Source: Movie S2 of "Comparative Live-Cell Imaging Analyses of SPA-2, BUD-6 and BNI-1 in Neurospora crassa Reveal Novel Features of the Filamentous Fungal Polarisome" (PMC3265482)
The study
The authors film fluorescently tagged versions of three proteins, SPA-2, BUD-6 and BNI-1, at many developmental stages of the filamentous fungus Neurospora crassa. They compare where each protein is found and examine gene deletion mutants. The yeast relatives of these proteins belong to the polarisome, a complex that helps direct polarized growth.

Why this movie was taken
It belongs to the part on cell fusion between conidial germlings (young cells grown from asexual spores) through short protrusions called conidial anastomosis tubes (CATs). The cells express BUD-6-GFP, from a ccg-1 promoter in a strain that also keeps its native bud-6 gene. One greyscale panel shows GFP fluorescence only; brighter means more BUD-6-GFP. There is no membrane or cell-wall marker. The printed clock runs from 0 to 36 min in the usable frames; the frame interval is not stated. No scale bar is drawn. The microscope used for this particular movie is not stated.

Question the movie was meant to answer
Where is BUD-6-GFP in germlings during CAT interaction and fusion, and does its distribution change over time?

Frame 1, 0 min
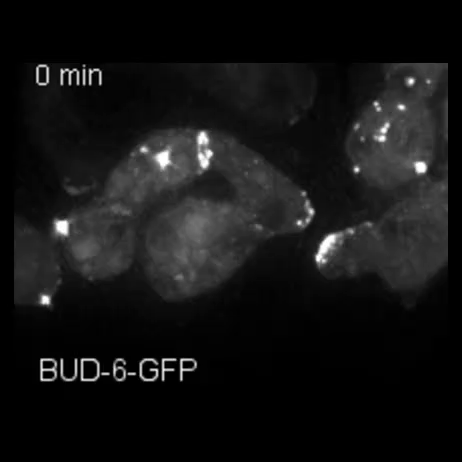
Two Neurospora germlings are apparently preparing to meet: their protrusions face each other across a narrow gap, and each has gathered BUD-6-GFP at its tip. In other work, genetically similar germlings attract each other by an exchanged, still unidentified signal, steer their CATs together, then adhere, dissolve the intervening wall and merge their cytoplasm. Yeast Bud6 binds actin and helps the formin Bni1 nucleate actin cables, which guide secretory vesicles to growth sites. BUD-6 probably does similar work here, so its cortical position should indicate where growth machinery is assembled, though not growth itself. The movie asks whether that position changes as the cells approach and fuse.

Polarity is already established but unequal. The right-hand germling holds a dense crescent, skewed toward the side of its tip facing the partner, consistent with steering toward it; the left-hand tip carries only a thin arc of separate puncta. A dark gap remains, though without a wall marker first contact cannot be judged precisely. Farther back, the left-hand germling has a beaded band across its width, probably a septum or septation site. Bright spots elsewhere, some where cells abut, could be other interaction sites or aggregates from ccg-1-driven expression. The rest of BUD-6 forms a faint cytoplasmic pool.

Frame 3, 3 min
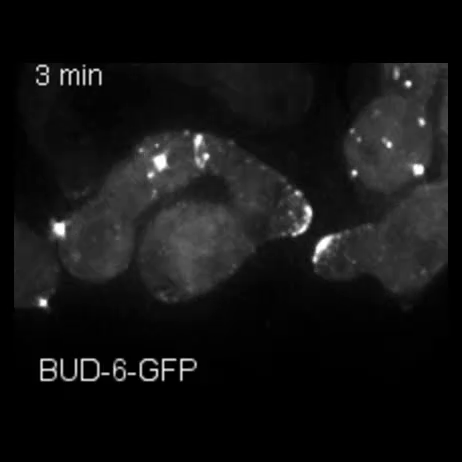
The left-hand germling is strengthening its polarity site, making the pair more evenly matched. Its scattered tip puncta have given way within 3 min to a brighter, nearly continuous BUD-6 crescent, strongest on the flank facing the partner. BUD-6 was probably recruited from the cytoplasm or neighbouring cortex, where small puncta now lie just behind the tip, and positive feedback may hold it there. A small focus change could exaggerate the gain, but the partner's crescent did not brighten with it; it stayed on its facing side and became thinner and smoother. Both cells thus seem to aim their growth machinery at each other before touching, as expected if each senses the other. The gap has already narrowed by about a quarter, so one or both tips are extending while BUD-6 reorganizes.

The band farther back now looks like a slim, open loop, which fits a cortical ring at a septum seen obliquely and supports the earlier reading, though tilt or focus could contribute.

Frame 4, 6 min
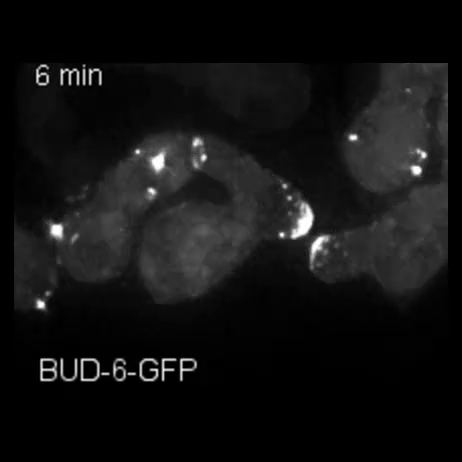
The left-hand germling keeps concentrating its polarity machinery toward its partner: BUD-6 has built up from a thin arc into a broad, dense cap, heaviest on the facing flank. Fewer fine puncta remain behind it, mainly a few larger ones along the flanks, so nearby cortical BUD-6 may have been gathered into the cap, though focus could also hide small spots. The right-hand germling has changed in the opposite sense. Its crescent is thinner and less intense but still faces the partner, with puncta just inside, so the stronger site is now on the left.

In other work, the signalling proteins MAK-2 and SO alternate between paired tips about every 4 min (PMC6455062). In fusing hyphae filmed in the same study, BUD-6 itself switches between the facing tips on a similar time scale. This reversal could be one step of such an alternation, but a single reversal does not show oscillation.

The gap has kept narrowing and is nearly closed where the left-hand cap faces its partner, which fits directed extension by one or both tips; fusion is not evident. The septum-like ring persists, so the cell keeps BUD-6 there while remodelling its tip.

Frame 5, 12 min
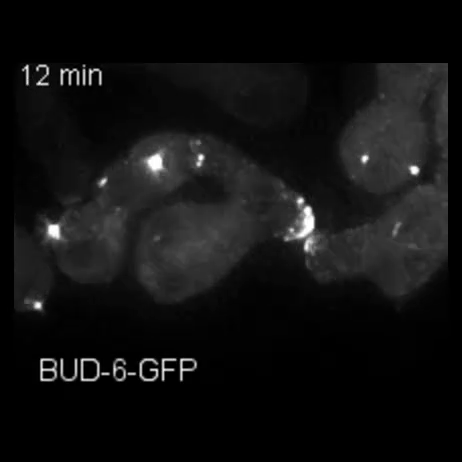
The two germlings have now closed the gap and appear to touch, and each is focusing BUD-6 around the meeting point. The right-hand cell's crescent, which lined much of its tip at 6 min, has shrunk to a small, weaker patch at the corner against its partner. The left-hand cap remains dense but now follows the front and the flank next to that patch. This probably means the growth machinery is being narrowed from a broad searching tip to a contact site, where secretion could deliver adhesion or wall-remodelling material. The tips still carry separate BUD-6 domains, and without a wall or cytoplasmic-mixing marker, fusion cannot be inferred. The left-hand site is stronger at both 6 and 12 min, but a gap of 6 min could hide a switch and its return, so alternation is neither supported nor excluded.

The septal ring has faded to a few puncta, perhaps as septation finishes, though focus may contribute. A short rod has appeared inside the right-hand cell; it crosses only a small part of the cell's width, so it is more likely an aggregate or BUD-6 on an internal structure than a septum. In the neighbouring cell, one bright spot now lies away from the edge, which fits a mobile aggregate better than a fixed interaction site.

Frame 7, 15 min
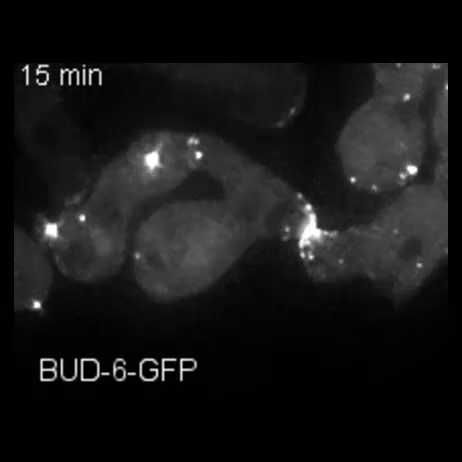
The paired germlings are consolidating their contact, and BUD-6 is now concentrated at the shared interface. The separate cap and patch of 12 min have become one continuous, very bright zone where the tips press together, while the left-hand cell's lower, non-contacting flank has lost most of its signal, leaving a few puncta. The right-hand cell has probably strengthened its side too: its weak patch is gone, and puncta line its front and upper flank beside the contact. Both cells may be directing secretion there, which could deliver adhesion or wall-degrading material. Whether actin cables guide it is uncertain: in other work they are enriched at germling CAT tips but slowly disappear after contact, while actin patches remain (PMC6455062). The domains now overlap too closely to assign signal to either cell, and their joining does not show that the membranes have fused.

New puncta also appear at the edges of several neighbouring cells, so a focus shift may contribute, although it would not easily explain the redistribution at the contact. The rod in the right-hand cell has vanished, as expected of a transient internal body; the left-hand septal puncta persist.

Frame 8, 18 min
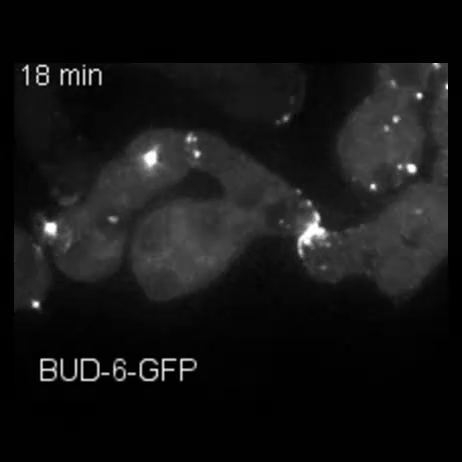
The joined tips are holding their position and tightening BUD-6 around the contact rather than extending further. The intense core stays where the cells press together, while puncta along the left-hand cell's upper flank and the right-hand cell's upper edge have dimmed or disappeared. On the right-hand cell's front, separate puncta have given way to a smooth arc continuous with the core, which supports the earlier inference that this cell also contributes. Nearby cortical BUD-6 has probably been captured at the interface or lost to the cytoplasm, although a slight focus change could have the same effect. The core is too bright to tell whether its total BUD-6 is rising.

In other work, CATs stop growing on contact and then remodel the wall between them; sustained BUD-6 here would suit secretion for that work, but no opening is visible.

The septal puncta persist, whereas spots in the neighbouring cell have changed position, fitting mobile aggregates.

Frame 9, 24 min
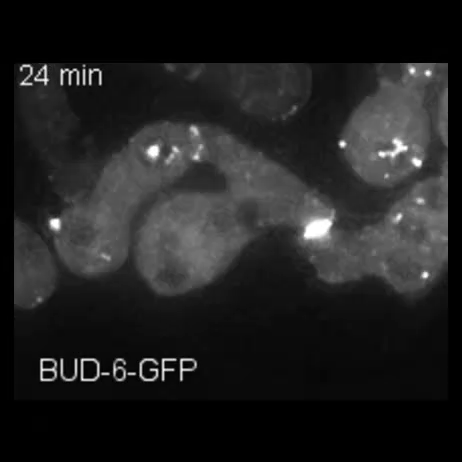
The paired germlings have gathered their contact-site BUD-6 into one compact plate across the junction. At 18 min the signal still branched and trailed along both tips. Now the right-hand cell's frontal arc and the scattered puncta beside it are gone, leaving only a short, weak tail on the left-hand cell's upper edge. Each cell has probably restricted its cortical machinery to the shared wall, where it could aim secretion at remodelling or dissolving it, although no actin marker shows whether cables are still present to guide it. The plate is saturated, so its total BUD-6 cannot be compared, and no opening is visible that would show fusion.

Cytoplasm looks brighter in cells throughout the field, including those outside the pair, and the surrounding medium has brightened too. A display or exposure change, perhaps with a focus shift, is therefore likelier than BUD-6 release or mixing through a pore.

The left-hand septal puncta now line up as a broken band, but allowing for the brighter field its signal has continued to fall since 0 min. This fits a maturing septum losing BUD-6, although focus or bleaching may contribute. In the neighbouring cell, a branched internal cluster has appeared, probably aggregates or BUD-6 on an internal structure.

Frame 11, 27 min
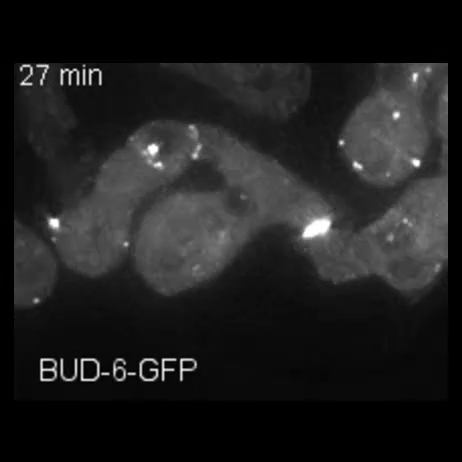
The paired germlings are holding BUD-6 at their junction as a stable, dense plate. It keeps its position and orientation, and the last short tail along the left-hand cell's upper edge has gone, so the cortical signal is now almost wholly confined to the interface. Continued recruitment or slow loss could keep BUD-6 there while the shared wall is remodelled, but in other work actin cables decline after germling contact (PMC6455062), so its persistence does not by itself show cable-guided secretion. The plate has no visible central gap, but saturation could hide a small pore, so fusion remains undecided.

BUD-6 behaves differently elsewhere. The left-hand septal band persists as a beaded line, much weaker relative to the cytoplasm than at the start, so only a residual pool remains. In the neighbouring cell, the branched cluster has been replaced by separate spots, mostly near the edge, so a fixed internal structure is now unlikely; mobile aggregates fit better, though focus may contribute. A very faint line leads toward one spot there, possibly a cytoskeletal track, but no marker identifies it. The right-hand germling's internal spots have also shifted or dimmed, leaving the junction as the pair's steadiest strong site.

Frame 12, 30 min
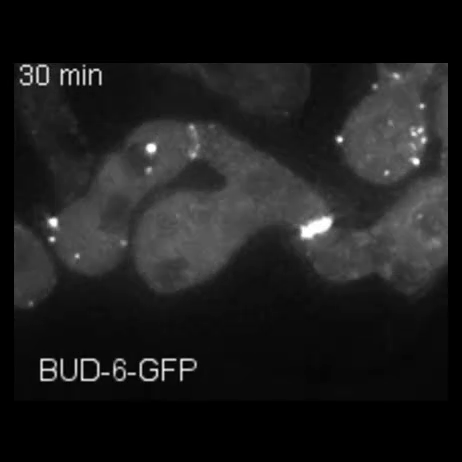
The paired germlings are still holding BUD-6 at their contact wall while their interiors rearrange. The plate keeps its place and angle but has become about a sixth longer and more bar-like, perhaps because BUD-6 spans more of the shared wall. A gain in brightness would not explain this, since the field did not brighten and the plate grew longer as it grew slimmer; a change in tilt could contribute. No break marks a pore, so fusion remains undecided.

The left-hand germling's rounded, BUD-6-poor area near the base of its protrusion has gone, and others appear at the far end of its spore body and beyond the septum. These are probably vacuoles excluding the cytoplasmic pool, moving or passing through focus. Organelle movement can accompany cytoplasmic mixing, but changes on both sides of the septum, away from the junction, are not specific evidence for it.

The septal band is now a thinner, more continuous line. Beyond it, the puncta around one bright spot have largely gone, and in the neighbouring cell, spots have gathered along one flank. These unstable pools contrast with the retained contact-site BUD-6.

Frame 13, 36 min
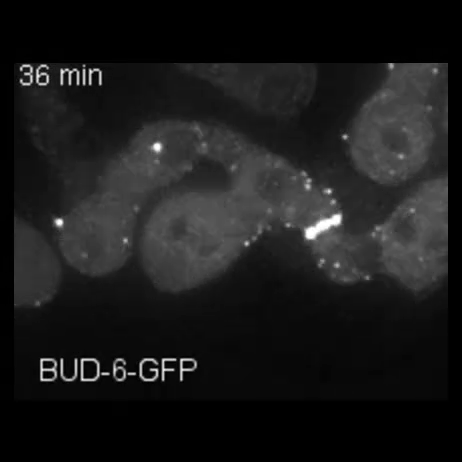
The paired germlings now have BUD-6 spread along what looks like the full width of their contact wall, while small BUD-6 patches have returned to the cortex on both sides. The plate is about half as long again as at 27 min and only about half as thick as at 24 min, continuing the lengthening seen at 30 min. It has three slight swellings, at both ends and in the middle, with narrower stretches between, so BUD-6 is beaded along the wall rather than gathered at a rim. In fusing hyphae filmed in the same study, an opening pore makes the plate's centre dim between brighter edges before the signal fades. Nothing comparable is visible here, although saturation could hide a small pore, so fusion is still unproven.

Puncta now line both flanks of the left-hand cell and appear in the right-hand protrusion, so the near-total confinement to the junction noted at 27 min did not last. They may have been released from the plate or newly assembled from the cytoplasm. Dark, probably vacuolar areas also appear in other cells, and the septal band has faded to weak puncta, so a focus change probably contributes. The neighbouring cell's flank cluster has largely disappeared, whereas the contact site has kept its BUD-6 since 15 min.

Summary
Conidial germlings that are about to fuse probably use BUD-6 to help organize secretion at chosen parts of the cortex. At 0 min, both tips carried BUD-6 facing the partner, with a dense crescent on the right-hand germling and a thin, punctate arc on the left-hand one. The gap narrowed steadily, already by about a quarter at 3 min. By 6 min the imbalance had reversed: the left-hand tip held a broad cap and its partner's crescent had weakened. The tips appeared to touch by 12 min, and by 15 min their separate domains had become one zone at the contact. Remaining tip-wide signal was then lost (18–24 min), leaving a compact plate that stayed in place. The plate began to lengthen at 30 min, and by 36 min it was a bar about half as long again as at 27 min; puncta had returned to the cortex on both sides. The pair thus appears to have shifted from directed growth to sustained work on a shared wall. In other work, actin cables slowly disappear after germling contact while actin patches remain (PMC6455062), so the retained BUD-6 need not mean cable-guided secretion. In other work, that wall is also broken down and the cytoplasms mix, but this movie shows neither step.

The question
BUD-6-GFP lies at the facing tips before contact and concentrates at the interface afterwards, so its distribution clearly changes. Frames at 0 and 6 min show polarized crescents and caps; 12 and 15 min show the transition; 18–27 min show tightening into a plate; 30 and 36 min show its spread into a contact-wide bar. The movie answers the question clearly for approach and contact, but only partly for fusion. It shows one pair, with no wall, membrane or cytoplasmic-mixing marker, and the saturated plate could hide a pore and prevents comparing amounts. Behaviour during or after pore opening, and each cell's share of the plate, remain unresolved. In fusing hyphae filmed in the same study, BUD-6 marks the rim of the opening pore and then fades from the site; this germling pair had not visibly reached that stage by 36 min. The ccg-1 promoter may also add non-native spots, and display brightness changes between 18 and 24 min throughout the field.

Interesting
First, the stronger BUD-6 site switched from the right-hand to the left-hand tip between 0 and 6 min. In the same study's hyphal fusion movie, BUD-6 switches between facing tips about every 4 min, so this could be one step of an alternation; unequal maturation remains possible. I am confident of the reversal, but sampling every 3–6 min with contact by 12 min cannot show an oscillation in this pair. Faster volumetric imaging of BUD-6 with MAK-2 or SO in many pairs would test this.

Second, the contact bar lengthened by about half between 27 and 36 min while cortical puncta returned. BUD-6 might be spreading along a widening contact and partly being released. The lengthening is clear; its cause is not, since tilt or focus could contribute. The bar's middle is as thick as its ends, so a pore rim is not supported. Unsaturated stacks with wall and membrane dyes, plus partners carrying different cytoplasmic labels, could decide this.

Third, the left-hand germling's septum-like BUD-6 band weakened from the start, relative to its cytoplasm, while the contact kept a strong plate. Septum and contact may manage separate pools, with BUD-6 leaving a maturing septum. Confidence is moderate, as the septum is unlabelled and other bright spots also faded, so focus or bleaching may contribute. Calcofluor staining would identify it, and photobleaching each site would compare turnover.

